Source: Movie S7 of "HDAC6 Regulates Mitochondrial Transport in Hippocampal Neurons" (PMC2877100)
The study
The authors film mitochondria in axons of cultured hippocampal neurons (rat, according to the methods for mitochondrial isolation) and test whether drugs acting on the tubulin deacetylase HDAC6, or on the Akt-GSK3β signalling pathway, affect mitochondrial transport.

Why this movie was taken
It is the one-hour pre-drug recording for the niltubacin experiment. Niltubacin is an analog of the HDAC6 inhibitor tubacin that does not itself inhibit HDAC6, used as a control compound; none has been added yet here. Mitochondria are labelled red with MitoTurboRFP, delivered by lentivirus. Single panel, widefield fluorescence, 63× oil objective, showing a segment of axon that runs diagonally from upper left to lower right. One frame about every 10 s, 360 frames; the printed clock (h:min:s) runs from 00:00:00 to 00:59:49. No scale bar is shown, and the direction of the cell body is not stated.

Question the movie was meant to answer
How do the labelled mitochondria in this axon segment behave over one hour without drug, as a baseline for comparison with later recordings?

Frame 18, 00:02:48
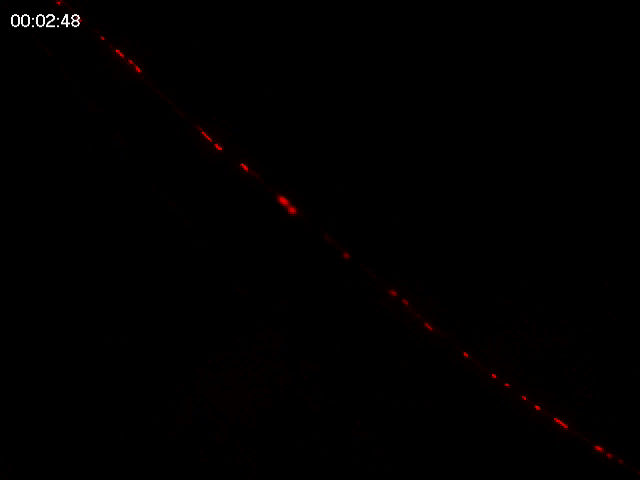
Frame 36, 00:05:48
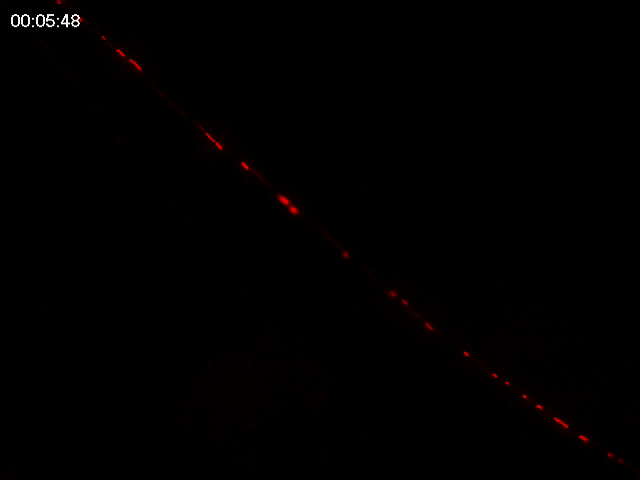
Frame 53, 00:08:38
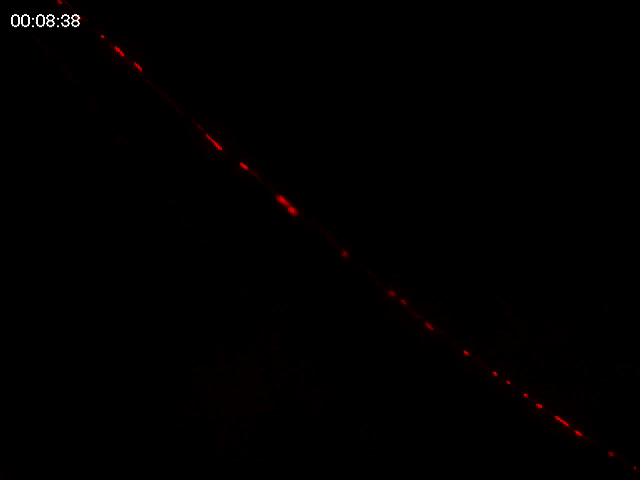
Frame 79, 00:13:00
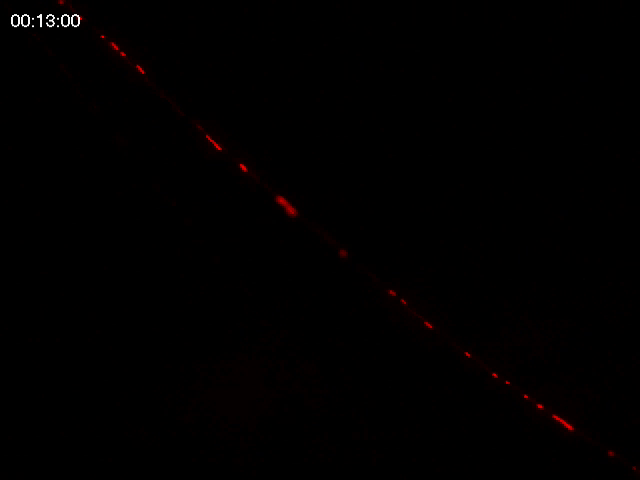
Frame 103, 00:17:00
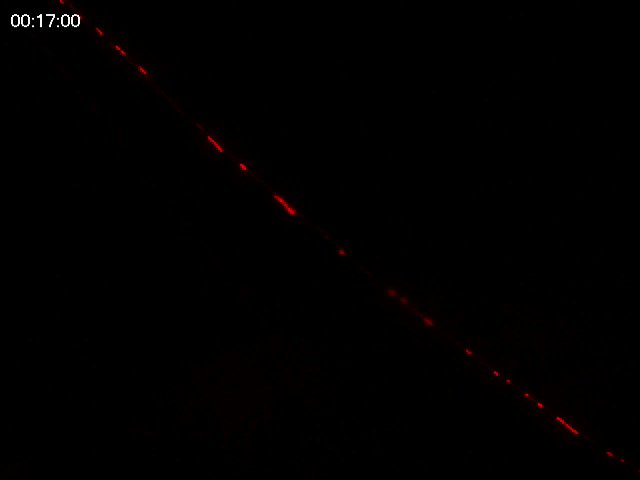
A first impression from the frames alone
A dim labelled spot stays at the site the rod vacated, and the traveller pauses there. Seen: after the upper-third rod creeps down the axon, a very faint spot remains where its upper end began and is recognisable in most close-ups to the end. The small traveller halts just beside this place (about frames 243-247) and again at it (about frames 257-261). When it leaves (frames 267-270), the faint spot is still there as a separate feature. Inference: the axon may have a fixed docking site, such as a varicosity or bouton, that first held the rod and later slowed the traveller. The spot could also be a dim mitochondrion or thin tubule left behind. The notes do not describe it, and it means the traveller's pauses are not all at bright mitochondria.

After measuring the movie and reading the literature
Faint fixed axon spot; passing mitochondrion halts nearby
A faint labelled patch on one axon stays put through three hour-long recordings beside the place a mitochondrion crept away from; one small passing mitochondrion halted just short of it and again on it, but two others crossed it later without stopping, so it is not shown to be a docking site.

No marker in this movie can say what the spot is, and the one available test of docking, whether other passers stop there, came out against it: 0 of 2 later crossings. What remains is a sound observation on one spot of one axon.

The spot is real. A straightened kymograph shows a dim line at s 149-155, parted from the rod by a dark gap from about frame 33-37. It starts at 55-60 and ends at 31-36 over a haze of 12-17. Eight of eight other vacated stretches fell to 5-21. It is there in 3 of 3 hours of this axon, shifts with the next dim patch as the axon drifts, and appears unmarked in the authors' own Fig 1C. The rod covered only its lower part at the start, and the upper part reads nearly the same in frames 1-6 as later, so 'left behind' may really mean 'was always beside it'.

The traveller halts 15 frames some 5-6 px short of the spot centre (about 1 um, inferred scale) and 7 frames on it. This is its longest dwell: 24 frames within 7 px, matched by 1.1% of windows on the track, but by 6.5% within the generally slow upper axon, and the site was picked after seeing the halts. It also halts 13 frames at s 90, where nothing is labelled. In the second hour after niltubacin one mitochondrion runs through the spot and halts about 14 frames 5-10 px beyond, and a fragment runs through without a halt. An obligatory stop is excluded; a loose slow zone is not.

Two small measurements bear on identity. After the visit the spot is about 22% dimmer while two other dim patches are not, and a barely visible track leaves it downward at frames 283-311. These lean towards a dim mitochondrion that can lose material, but each is a single event. A thickening with diffuse label remains possible; a bouton is untested.

The source text that I read does not mention spots or halting sites. The nearest known work, PMC6579510, already shows pausing near resting mitochondria and at repeated axon locations; docking machinery and detaching mitochondrial tails are also published. What is new is one unexplained example. Interest is low.

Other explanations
1. Fixed docking site such as a bouton (about 15%). For: rod end began there; longest dwell on the S7 track (24 frames); one long S9 halt 5-10 px beyond, and a bright S9 mitochondrion came to rest about 10 px below, where the first S7 halt maps (S7 to S8 shift -6 px, S8 to S9 0). Against: 0 of 2 S9 crossings stop at it; a 13-frame halt at s 90 with no landmark; 6.5% in the upper axon is not significant.
2. Dim mitochondrion or tail (about 40%, inside the best reading). For: gap opening at frames 33-37, fading from about 60 to 35, dimming after the visit, faint track leaving. Against: stays put for hours; shape unresolved; s 150-152 unchanged from frame 1, so not clearly shed by the rod.
3. Thickening with diffuse label (about 30%, inside the best reading). For: other weak patches (s 123, 377, 439); moves with the axon. Against: it fades while s 125 and 439 do not; no fill.
4. Codec ghost or rod halo (under 3%). Against: 8 of 8 vacated stretches keep no such residue, S8 and S9 show it, Fig 1C draws it.
5. Slowing by nearby stationary mitochondria as cause of the halts (about 30%, compatible with 2 and 3). For: published (PMC6579510). Against: first halt is about 20 px from the rod edge.

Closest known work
Nearest: PMC6579510 (opened by passages). Zebrafish axons; moving mitochondria spend more time stationary near resting ones (34% to 58% anterograde, 40% to 58% retrograde), and repeated tracking marks places where several pause. Same: site-related pausing. New here: only that one dim labelled spot persists by a crept-away mitochondrion, with one visitor halting; no statistics.
PMC10296243 (opened by passages): review of axonal mitochondrial docking; no dim residue.
PMC10998583 (opened by passages): tail-autotomy fission, a thin tail detaching; possible analogue, unresolved here.
PMC4705540 (opened by passages): stationary and passing axonal mitochondria fuse and divide in fly; could explain the exchange hinted at by dimming.
PMC6258764 (opened by passages): capture and immobilisation at specific axon points; synaptic context.
PMC2467486 (opened by passages): same lab; stationary, oscillatory, directional classes.
PMC3215736 (abstract opening only): GSK3beta, tau and mitochondrial pausing.

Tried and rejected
Codec ghost or generic residue: rejected. First S8/S9 kymographs used the S7 centreline, missed the axon and were redone. Halt-placement test not significant; dwell test significant on the whole track, not within the slow upper axon. Rod-edge sharpness test for presence at frame 1 was inconclusive: its skirt (70, 51, 40, 27) is broader than many edges but not all. One S9 vacated window in my first list was mismatched before and after; rerun with identical windows. S1 and S10 averages unsuitable. Absolute bleaching not measured.

